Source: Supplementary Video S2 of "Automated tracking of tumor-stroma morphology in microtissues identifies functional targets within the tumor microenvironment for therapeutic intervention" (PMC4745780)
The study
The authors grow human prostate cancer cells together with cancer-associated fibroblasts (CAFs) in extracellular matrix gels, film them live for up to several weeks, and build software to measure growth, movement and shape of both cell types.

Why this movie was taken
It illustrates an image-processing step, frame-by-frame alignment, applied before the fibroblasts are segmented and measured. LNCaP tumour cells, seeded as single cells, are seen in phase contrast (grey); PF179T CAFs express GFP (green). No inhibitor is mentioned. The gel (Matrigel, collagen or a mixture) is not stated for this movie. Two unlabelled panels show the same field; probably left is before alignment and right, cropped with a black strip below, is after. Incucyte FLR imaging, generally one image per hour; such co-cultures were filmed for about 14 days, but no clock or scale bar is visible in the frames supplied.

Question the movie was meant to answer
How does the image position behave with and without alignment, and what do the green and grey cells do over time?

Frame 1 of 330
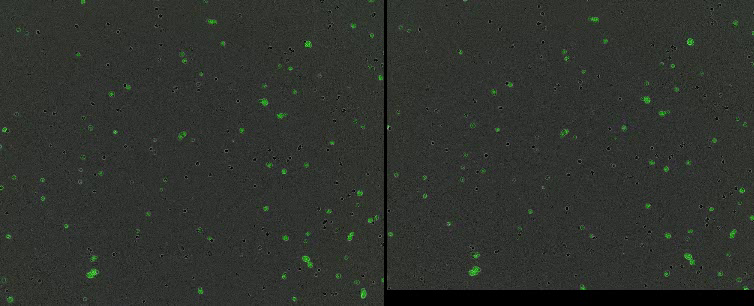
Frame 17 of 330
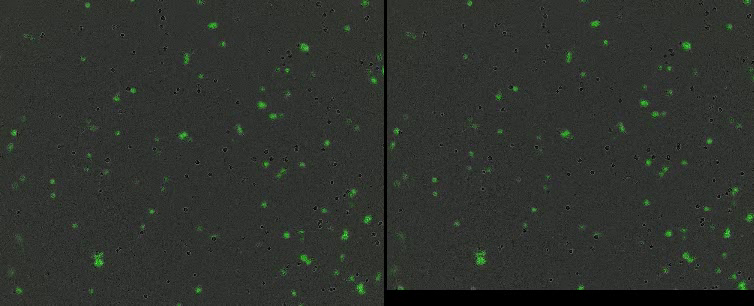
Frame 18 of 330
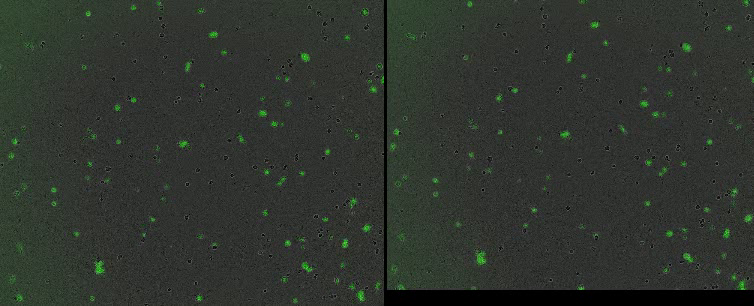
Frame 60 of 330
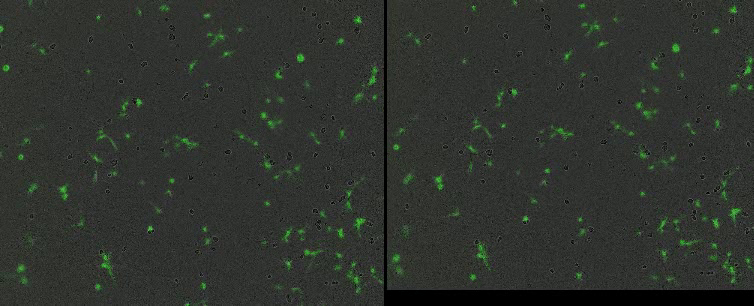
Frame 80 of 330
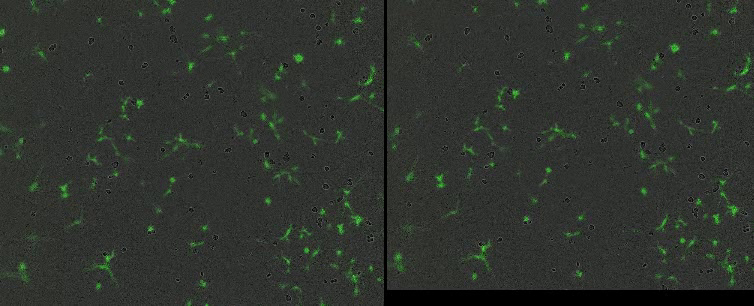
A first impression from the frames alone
Gel shrinkage is fastest while CAFs are still round, nearly stops as they branch, then resumes as strands form. The measured inward displacement is about 4% by frame 17, 9 to 10% by 60, almost none over 80 to 110, then slow again to about 20%. CAF spreading is most vigorous as shrinkage decelerates, so simple contraction by spreading CAFs does not fit the first phase. Two mechanisms are plausible: early passive settling or warming of the gel, then late tension from linked CAFs. The study's Matrigel culture with rounded CAFs also shrinks early but expands late, which supports separate causes.

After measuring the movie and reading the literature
Gel shrinks early, pauses, then shrinks again
In one filmed gel of tumour cells and fibroblasts, shrinkage is fastest while the fibroblasts are round, almost stops as they branch, then resumes, partly in small steps when the medium seems to have been changed.

The shrinkage in three stages is real in this one gel. Tracking grey tumour cells and green fibroblasts separately, linear scale falls to about 0.97 by frame 17 and 0.91-0.92 by frame 60, stays almost flat from 80 to 110, and declines to about 0.80-0.82 by the end. A second method agrees and imposed changes are recovered. At most 6% of green objects are branched or irregular before frame 33, when shrinkage is fastest; the paper's extension count peaks near frame 85, where shrinkage almost stops.

The deciding tests are missing: no cell-free gel, no fibroblast-only movie, no myosin block. Causes are therefore inferred.

The early loss probably does not need fibroblast spreading. In the Matrigel movie, with round fibroblasts, the curve to frame 110 is almost the same; in the collagen movie, with the most spread fibroblasts, scale stays at 1.00. That is one movie per gel. Against a general rule, two further movies from a Matrigel/collagen series lose only about 2% early.

The late loss probably needs active fibroblasts. One presumed control gel is flat and then falls to 0.92, while one presumed FAK-inhibitor gel does not shrink. Both rest on few, moving green cells, and FAK inhibition also lowers fibroblast number. A FAK inhibitor reducing fibroblast gel contraction is already known.

The restart is partly stepped. A sudden green haze, most likely fresh medium, appears six times; Methods give a change every third to fourth day. Excess shrinkage over three frames accompanies 6 of 6 events in green and 5 of 6 in grey. The link between late loss and the following day holds when the largest event is dropped (p 0.006), but tested one by one, only 1 of 6 events shows significant lasting extra loss. Elsewhere the step appears at 0 of 6 events in Matrigel, 0 of 6 in collagen, 1 of 4 in the presumed control and 0 of 4 with inhibitor. So the stepping is a feature of this gel, and osmotic, handling or focal effects remain about as likely as a serum response.

The paper does not report the strain. It treats image movement as camera shake, corrects translation only, and says this cell ratio did not contract the matrix. Fibroblast contraction with a plateau, and its promotion by serum, are known in collagen. What is left as new is small: early loss with round fibroblasts in two Matrigel-containing gels, a pause during branching, and possible feeding steps in one.

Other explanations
(a) One continuous CAF contraction with a lag, about 15%. For: late loss seen with CAF networks in s010, and only 2% early loss there. Against: early curve matches Matrigel with round CAFs and is absent in collagen with spread CAFs.
(b) Steps are physical (osmotic, cooling, gel slip, focal plane) and not CAF contraction, about 45% for the steps. For: onset within one frame; grey and green differ at 286 (-0.73 / -1.79%); lasting extra loss passes in 1 of 6 events. Against: 0 of 6 in Matrigel and 0 of 6 in collagen, which were presumably handled alike.
(c) Registration or optical artefact for the whole curve, about 5%. Against: two methods, two channels, synthetic warps and the flat collagen movie.
(d) Matrigel late expansion as proof of separate causes: ICP gives 0.887 to 0.95, but late matches lie near background and organoids grow sevenfold in area (Supp. Fig. S2F), so spots may be pushed apart. Not relied on.
(e) CAF motility biasing green tracking: grey spots show the same course; not excluded in s010 and s014, where only green exists.

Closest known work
Nearest opened: PMC2764386, ocular fibroblasts in collagen; cells start round, spread by about 6 h, protrusive activity drives early contraction, corneal fibroblasts plateau by 72 h. Same: time-lapse shape against contraction, with a plateau. Differs: contraction goes with spreading, collagen only; no restart in the passages read.
PMC7537788 (opened): contraction of lung fibroblast collagen microgels imaged over about 175 h; a FAK inhibitor (PF 431396) reduced it. Same: kinetics and FAK dependence. Differs: detached collagen; no Matrigel or feeding steps in the passages read.
PMC1318462 (opened): serum augments contraction of floating collagen gels over 5 days. Differs: daily areas, no feeding steps.
PMC6702460, PMC11179580 (openings only): collagen gel contraction platform; CAFs change matrix stiffness.
Left as new: early loss with round CAFs in Matrigel-containing gels (2 gels), a pause during branching, and possible feeding steps (1 gel).

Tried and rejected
Withdrawn from the first version: steps in s014 at 169 and 267, which were single-interval values and fail the 3-frame test (0 of 4), and sustained feeding-driven contraction as a general rule (1 of 6 events here; 1 of 4 steps in s010). Also rejected: duplicate frames, defocus, faster loss in CAF-dense quadrants, s004 as a replicate, Matrigel late expansion.

